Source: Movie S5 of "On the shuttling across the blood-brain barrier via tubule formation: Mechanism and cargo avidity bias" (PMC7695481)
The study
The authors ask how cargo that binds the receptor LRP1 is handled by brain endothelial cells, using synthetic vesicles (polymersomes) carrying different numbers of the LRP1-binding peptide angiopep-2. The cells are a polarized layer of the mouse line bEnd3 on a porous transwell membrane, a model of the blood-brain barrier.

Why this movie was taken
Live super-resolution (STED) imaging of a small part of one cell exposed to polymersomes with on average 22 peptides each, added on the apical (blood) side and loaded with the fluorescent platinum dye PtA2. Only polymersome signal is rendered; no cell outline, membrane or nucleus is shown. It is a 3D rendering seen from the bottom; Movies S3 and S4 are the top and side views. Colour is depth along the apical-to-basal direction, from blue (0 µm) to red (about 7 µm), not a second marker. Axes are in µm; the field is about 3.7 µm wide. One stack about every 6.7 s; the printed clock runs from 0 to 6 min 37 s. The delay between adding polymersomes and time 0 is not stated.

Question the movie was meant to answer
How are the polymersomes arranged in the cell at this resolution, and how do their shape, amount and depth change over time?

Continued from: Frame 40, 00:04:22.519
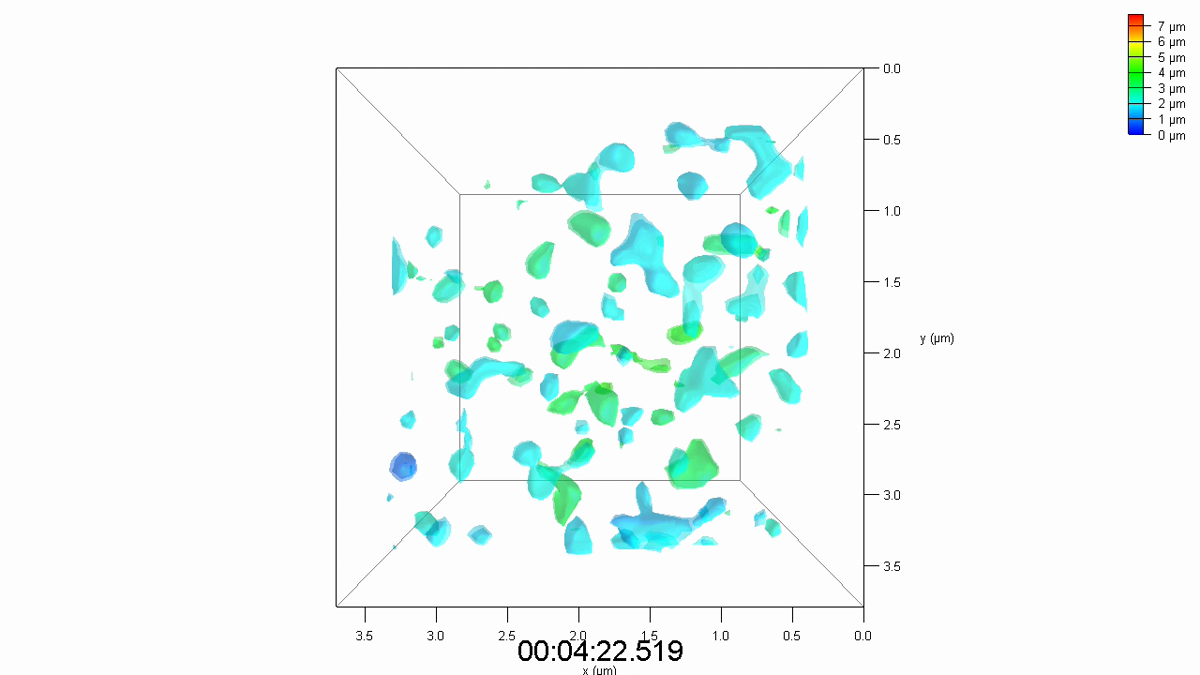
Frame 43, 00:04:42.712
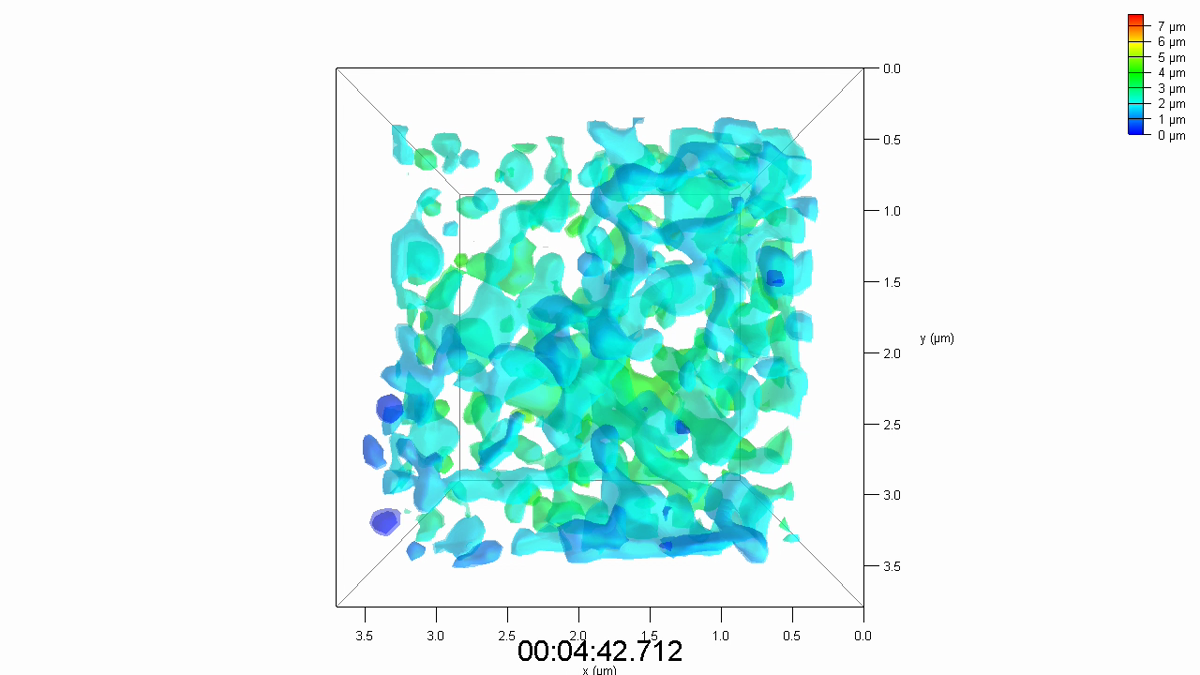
The cell's visible cargo thins further by 4 min 29 s, then rebounds over two intervals, with most of the gain in the last 6.7 s. The final crowded mesh spans about 1 to 4 µm, so its abrupt, field-wide return again fits rising detected signal better than mass uptake.

At the low point the two sheets, near 2 and 3.2 µm, are again distinct. A cluster at 2 to 4 µm near the centre is replaced by 4 min 36 s by a branched body near 4 µm with an arm reaching outward. Carriers could have gathered and tubulated there, but the centre is one of the places cargo usually occupies, and packed vesicles could merge in the rendering, so fusion is not shown.

Curved rods now appear near 1 µm, with a few compact bodies closer to 0 µm. The cargo averages about 2.6 µm deep, against 2.9 µm when nearly as dense at 0 min 7 s, and about 13% of it lies within 1.5 µm of the presumed basal face, against 5% then. This slow shift is consistent with cargo moving basally, but gradual focus or sample drift would produce it too, so delivery remains unproven.

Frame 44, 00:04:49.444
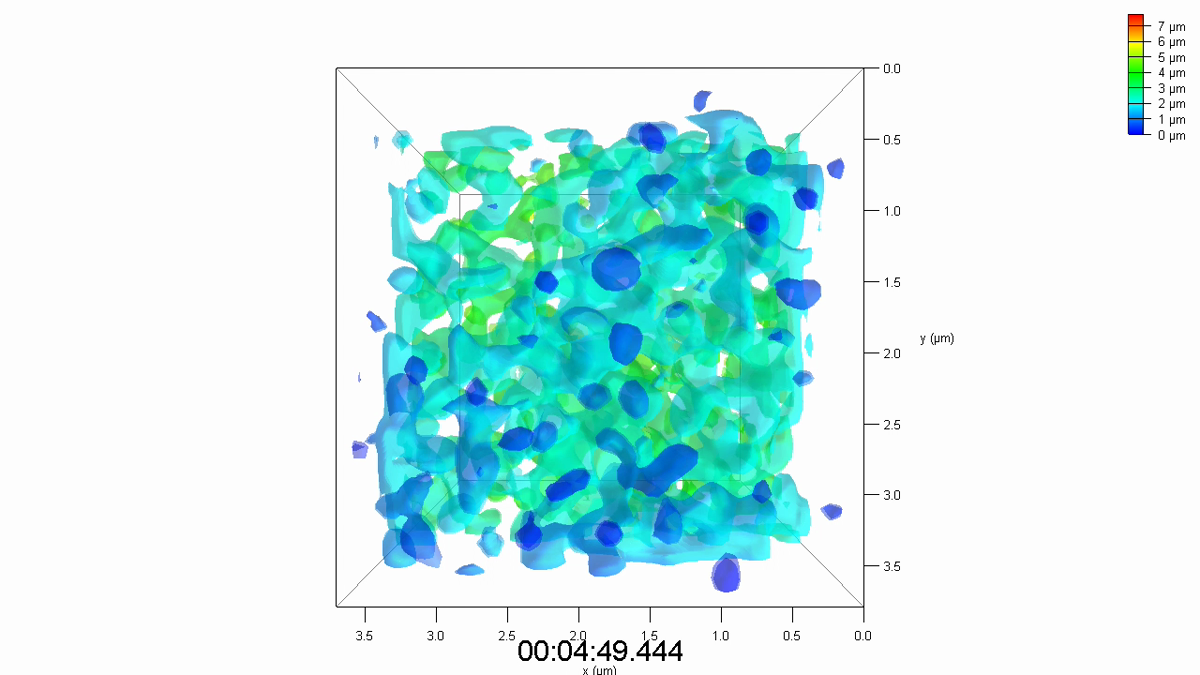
The cell's visible cargo surges again within 6.7 s, spreading toward both faces. Mesh at about 1 to 4 µm closes most of its gaps, while some 20 or more compact bodies appear near 0 to 1 µm across the whole field, where only a few had been, mostly near the margins. Motor-driven carriers could cover 1 to 2 µm in this time, so taken alone this might be a wave toward the basal face. Yet a matching fringe appears at the opposite edge, where signal beyond 4.5 µm rises more than twentyfold in the same interval. Cargo would have to spread both ways at once, so rising detected signal revealing dim bodies at both edges is much the better explanation.

Cargo nearest the presumed basal face is mostly separate, round to oval and about 0.1 to 0.35 µm wide, while the deeper cargo is interconnected, as at clock zero. The opposite fringe is just as fragmented, so rounding is not special to the basal side. Isolated peaks of weak signal at the edges of the cargo explain it more simply than rounded carriers budding from a tubular network.

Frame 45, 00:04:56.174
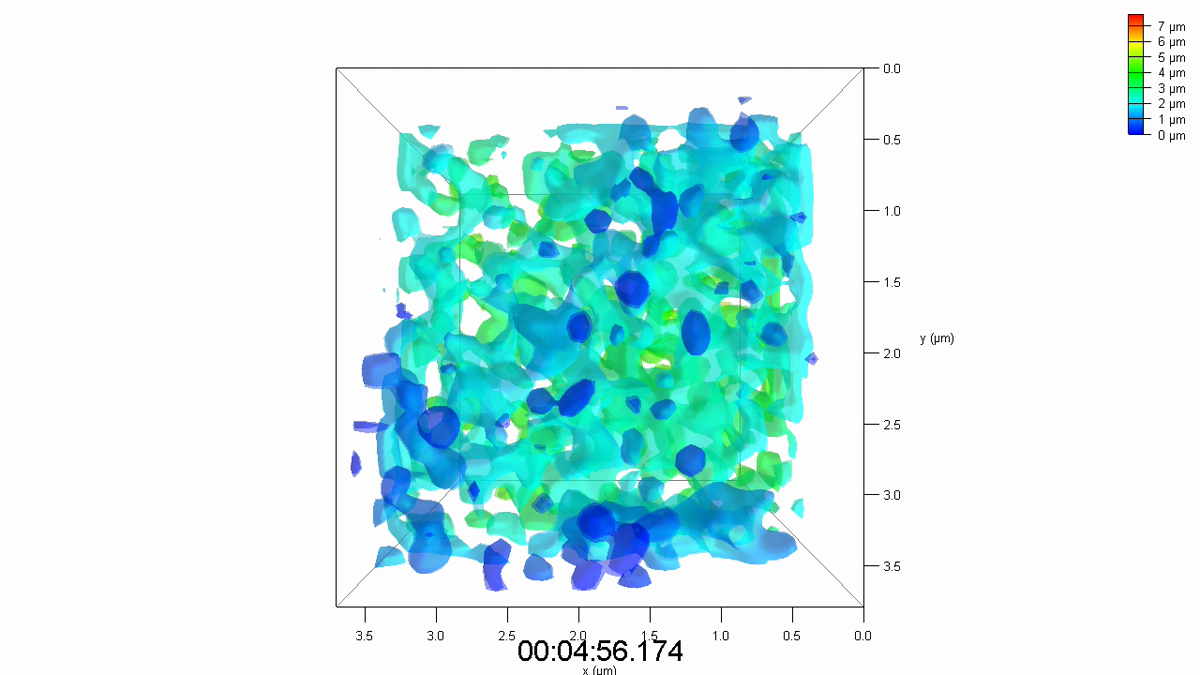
The cell keeps its dense cargo network for a second stack, with the fringes near both faces still visible but rearranged. Roughly 20 or more bodies lie near 0 to 1 µm, whereas the earlier brief return there vanished within an interval or two. They cannot be tied to the bodies seen there 6.7 s before: their positions agree no better than those in unrelated dense stacks. Turnover is as complete in the deeper mesh, so it does not single out carriers at the basal side. Displacements of a few tenths of a micrometre would be enough, and so would signal fluctuation. Persistence over two stacks does not show release.

Not all of this cargo is compact. A bent body about 0.6 µm long appears near 0 to 1 µm, and two rounded bodies nearer the centre share a narrow neck. These could be a short tubule and a carrier dividing or two fusing, or neighbouring vesicles merged by rendering. The deeper mesh stays mainly at 2 to 4 µm, without a clear compensating loss.

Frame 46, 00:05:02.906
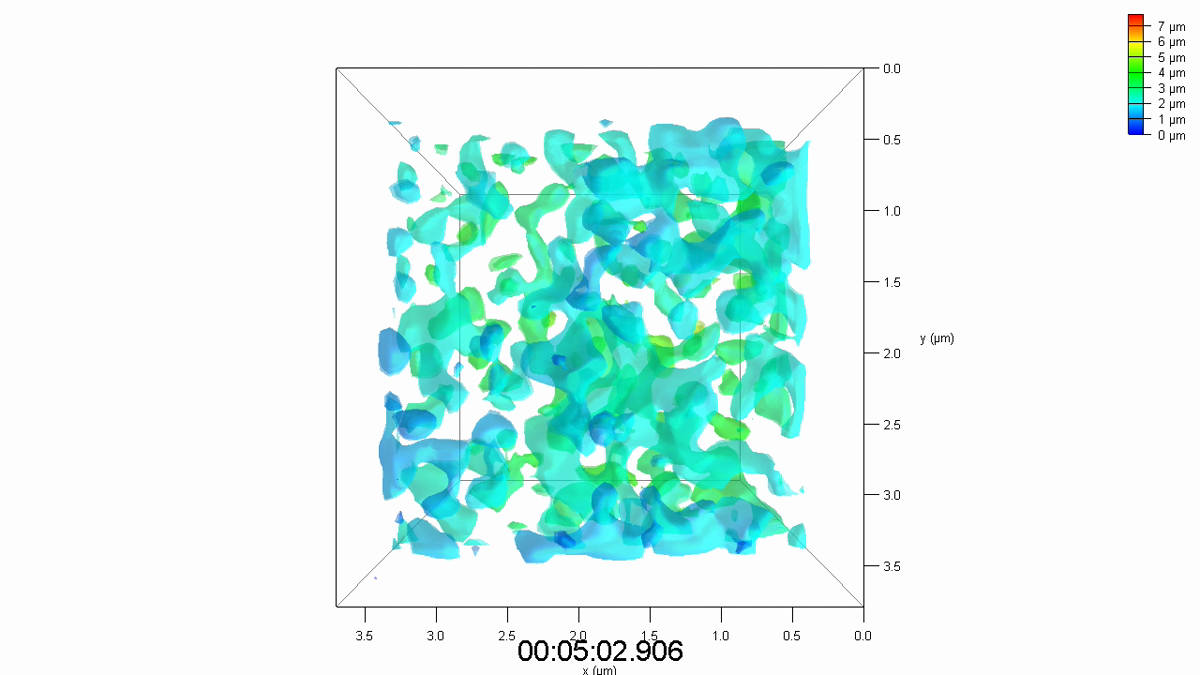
The cell loses almost all visible cargo at both of its edges within 6.7 s, while much of the deeper network remains. Of the roughly 20 bodies near 0 to 1 µm, only a few small traces are left. Release across that face would produce such a loss, but signal beyond 4.5 µm, on the other side, falls by about 85% at the same time, and near-simultaneous exocytosis across the field is unlikely in any case. The mesh at 2 to 4 µm also opens, so a shared drop in detected signal, removing the weaker isolated bodies first, explains it better; a focus shift alone should favour one edge. The basal bodies' two-stack persistence is therefore not evidence of delivery.

The thinning exposes a winding strand near 3 to 4 µm, roughly 1 µm long and 0.2 µm wide, that fits cargo along a tubule better than a round endosome, though aligned vesicles could look alike. A curved band at about 1 to 1.5 µm lies beside the site of the lost bent body, but bodies change so completely between stacks that it cannot be taken as the same carrier.

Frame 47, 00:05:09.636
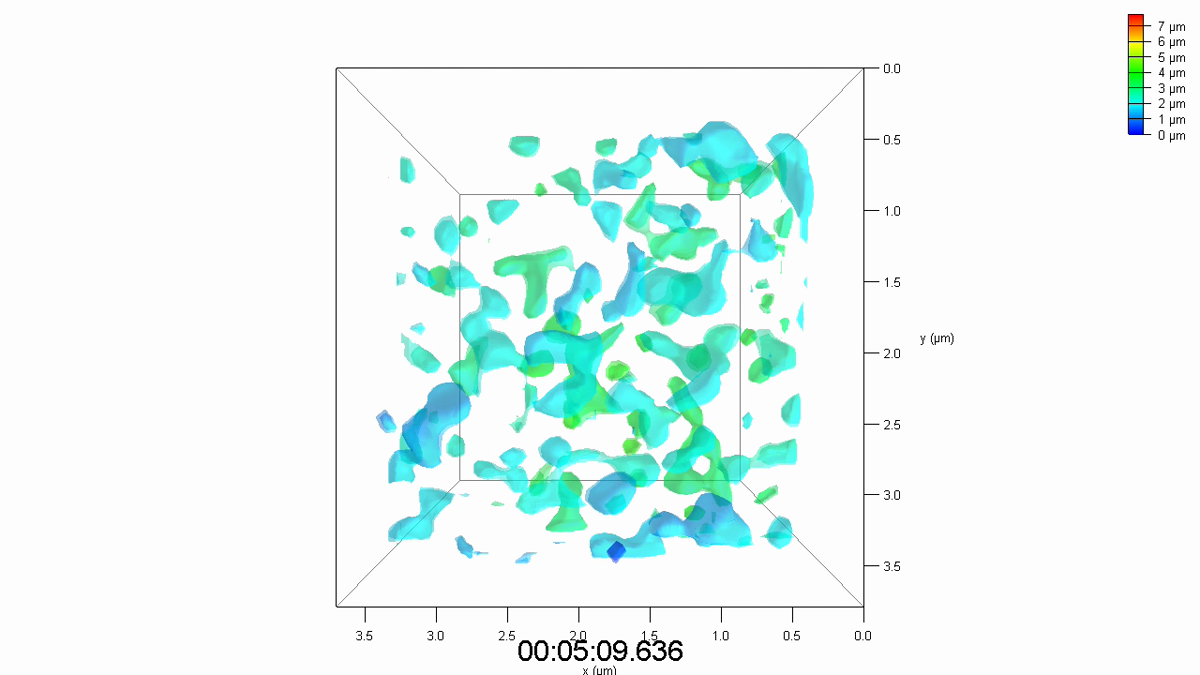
The cell's cargo network breaks up for a second successive interval, now losing about half of its mesh at 2 to 4 µm. Loss throughout this depth range, without build-up at the presumed basal face, again fits falling detected signal better than export. Only one or two tiny bodies lie close to 0 µm.

The thinning uncovers separate shapes. Near one margin, a thick curved body about 0.7 µm long lies at 1 to 1.5 µm, where cargo also lay one stack earlier, though mostly at other depths. Carriers may have moved together there, but bodies throughout the field are redrawn at each stack, so gathering or fusion is not shown.

The winding strand near 3 to 4 µm is gone, and a T-shaped body near 3 µm, with arms about 0.2 µm wide, spans the site of its lower part and neighbouring compact bodies. This fits a branched tubule, but abutting vesicles remain possible. Two separate rods lie near the former curved band at 1 to 1.5 µm, yet one stack cannot establish fission.

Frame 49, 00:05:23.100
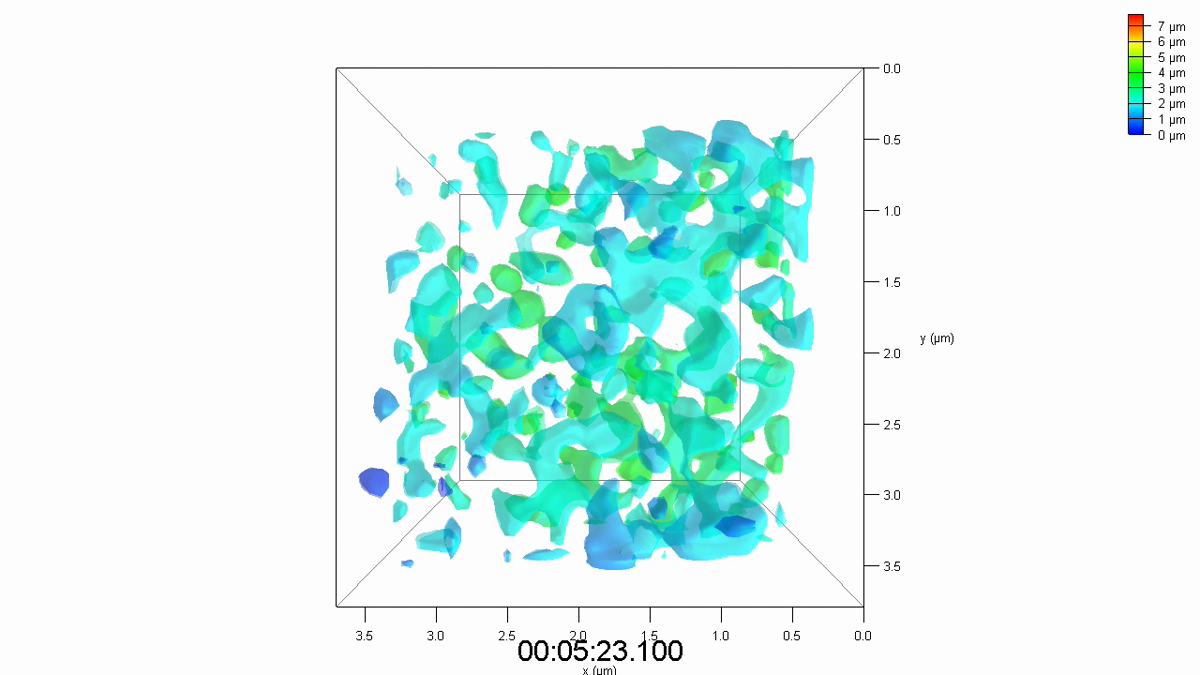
The cell first rearranges its cargo without much change in amount, then rebuilds a dense network within the next 6.7 s. By 5 min 16 s, the T-shaped body near 3 µm is no longer recognizable, the thick curved body near one margin is gone, and a winding strand at about 2 µm crosses the field. Because amount changes by only 10 to 20%, a simple rise or fall in brightness cannot produce this turnover. Carrier movement or remodelling is plausible, needing displacements of only a few tenths of a micrometre, although signal noise could also reshape weak bodies.

The later gain spans about 1 to 4 µm, so rising detected signal again explains most of it better than new uptake. A perforated sheet over 1 µm across at 2 µm covers a region that was partly empty one stack earlier; it probably reflects crowded carriers merged by rendering.

A separate assembly at 1 to 2 µm along another margin keeps its place while changing shape, which fits a lasting accumulation site or simply stronger signal there. The few compact bodies returning near 0 to 1 µm still do not show basal delivery.

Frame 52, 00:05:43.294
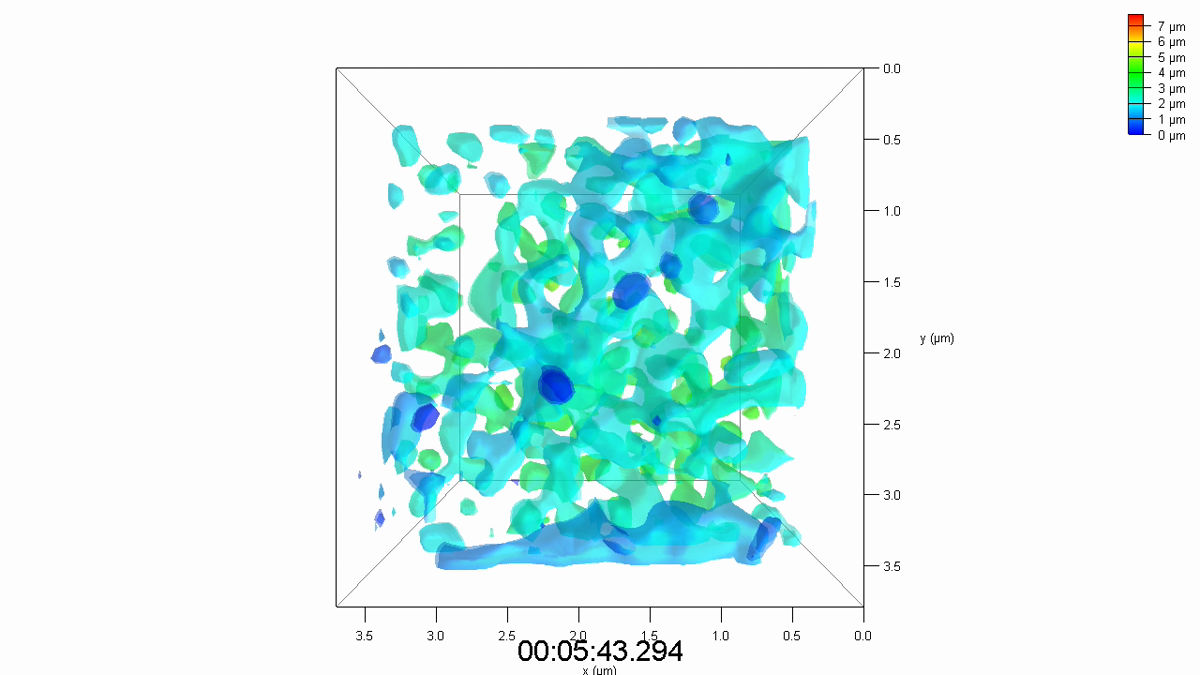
The cell's cargo network breaks down once more by 5 min 30 s, then rebuilds over two intervals into a mesh nearly filling 1 to 4 µm. At the low point, sheets have given way to separate rods and branched bodies. The common fall and recovery again fit changing detected signal, although carriers may also be rearranging.

Near the presumed basal face, a rounded body lies close to the same margin in each of three successive stacks, within about 0.3 µm. Cargo often comes nearest to 0 µm along that margin, so these could as well be different bodies in a favoured place as one slowly moving carrier. Several compact bodies, about 0.15 to 0.25 µm wide, appear near 0 µm in the interior only in the last stack, when the mesh is densest, with no matching deeper loss, so delivery remains unproven.

The marginal assembly at 1 to 2 µm persists, then lengthens to over 2 µm. Its straight side follows the edge of the imaged volume, so it may be a larger cargo mass cut by that edge rather than a single tubule, and its growth accompanies the general rise.

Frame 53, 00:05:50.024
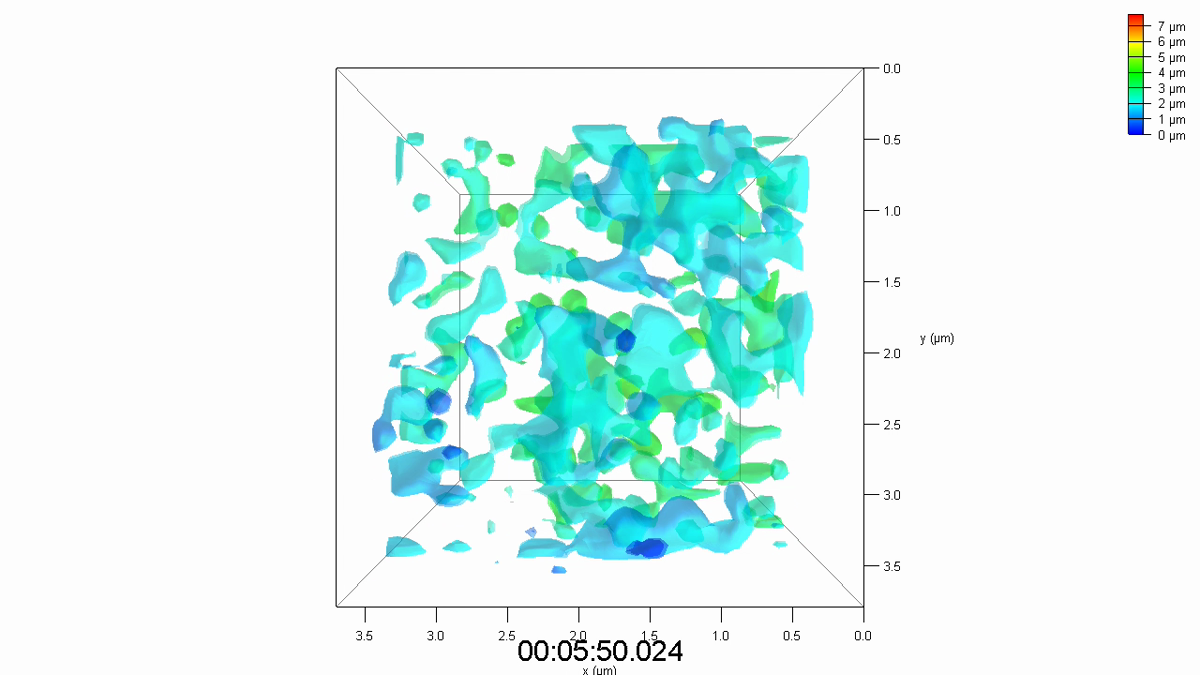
The cell's cargo network opens at about 2 to 4 µm while broad sheets remain near the centre and one corner, a milder loss than the earlier collapses. Because links disappear across much of the field, falling detected signal remains the likelier main cause.

Near the presumed basal face, the four prominent interior bodies at 0 to 1 µm are no longer in place; one smaller body lies between their former positions. Release or movement could explain this, but the few bodies deepest in the cell fade over the same interval, as when both edges dimmed together before. Their one-stack appearance gives no evidence of delivery. Two similar rounded bodies now lie near the margin where cargo often comes closest to that face, and neither can be identified with an earlier one.

Close by, a body about 0.5 µm across at 1 to 1.5 µm occupies a site that held only smaller pieces. Such one-stack gains are common, so local gathering is not shown. The long assembly along the neighbouring margin shortens to about 1.5 to 2 µm, leaving fragments, so its recent lengthening was transient.

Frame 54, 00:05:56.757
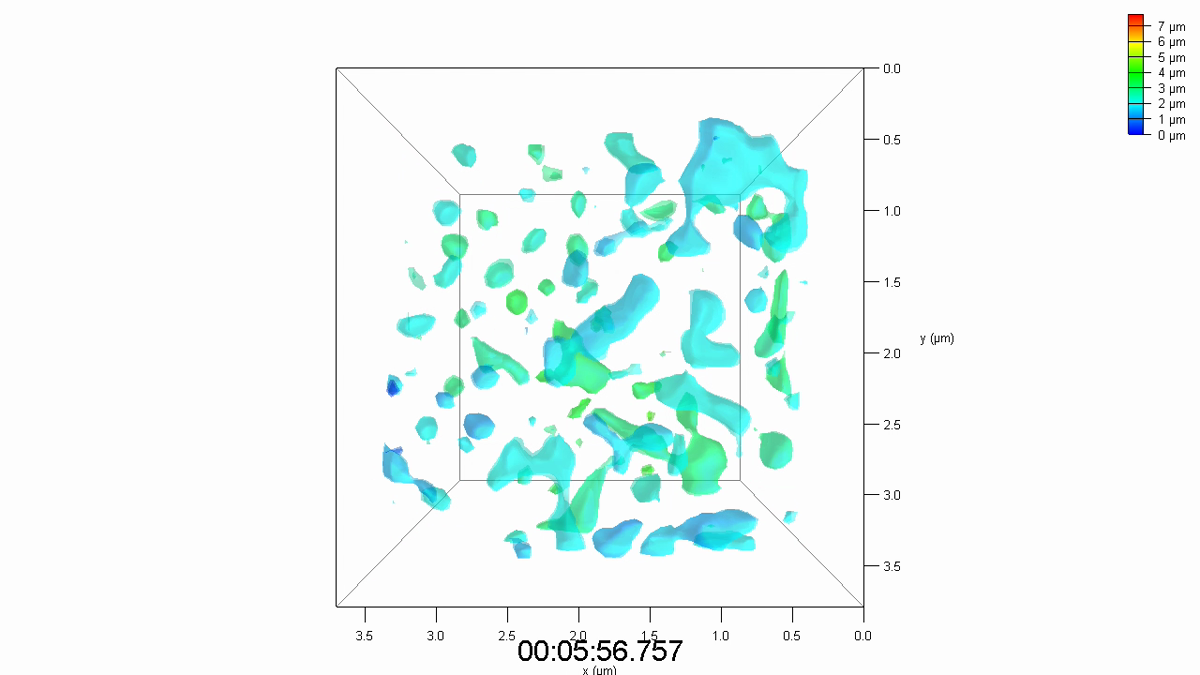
The cell's cargo network breaks up quickly across its main depths, with the broad sheets at 2 to 4 µm giving way to separate rods and compact bodies. Because nothing accumulates at the presumed basal face, falling detected signal again explains the overall loss better than export.

The thinning leaves a smooth rod near the centre at about 1.5 to 2 µm, roughly 0.7 µm long and 0.25 µm wide. Most of its site was already covered by the mesh one stack earlier, about half of it at the same depth, so it could be the brighter core of a larger assembly left as weaker links fade, or newly arrived cargo. Its form fits cargo packed in a short tubule. In one corner, a surviving sheet at about 2 µm tapers through a narrow neck to a flared end, which could be a constricting tubule or just a thinned link.

The marginal body about 0.5 µm across shrinks to a slender remnant, so it was short-lived. Nearby, a smaller rounded body lies closer to 1 µm and cannot be matched with the earlier ones.

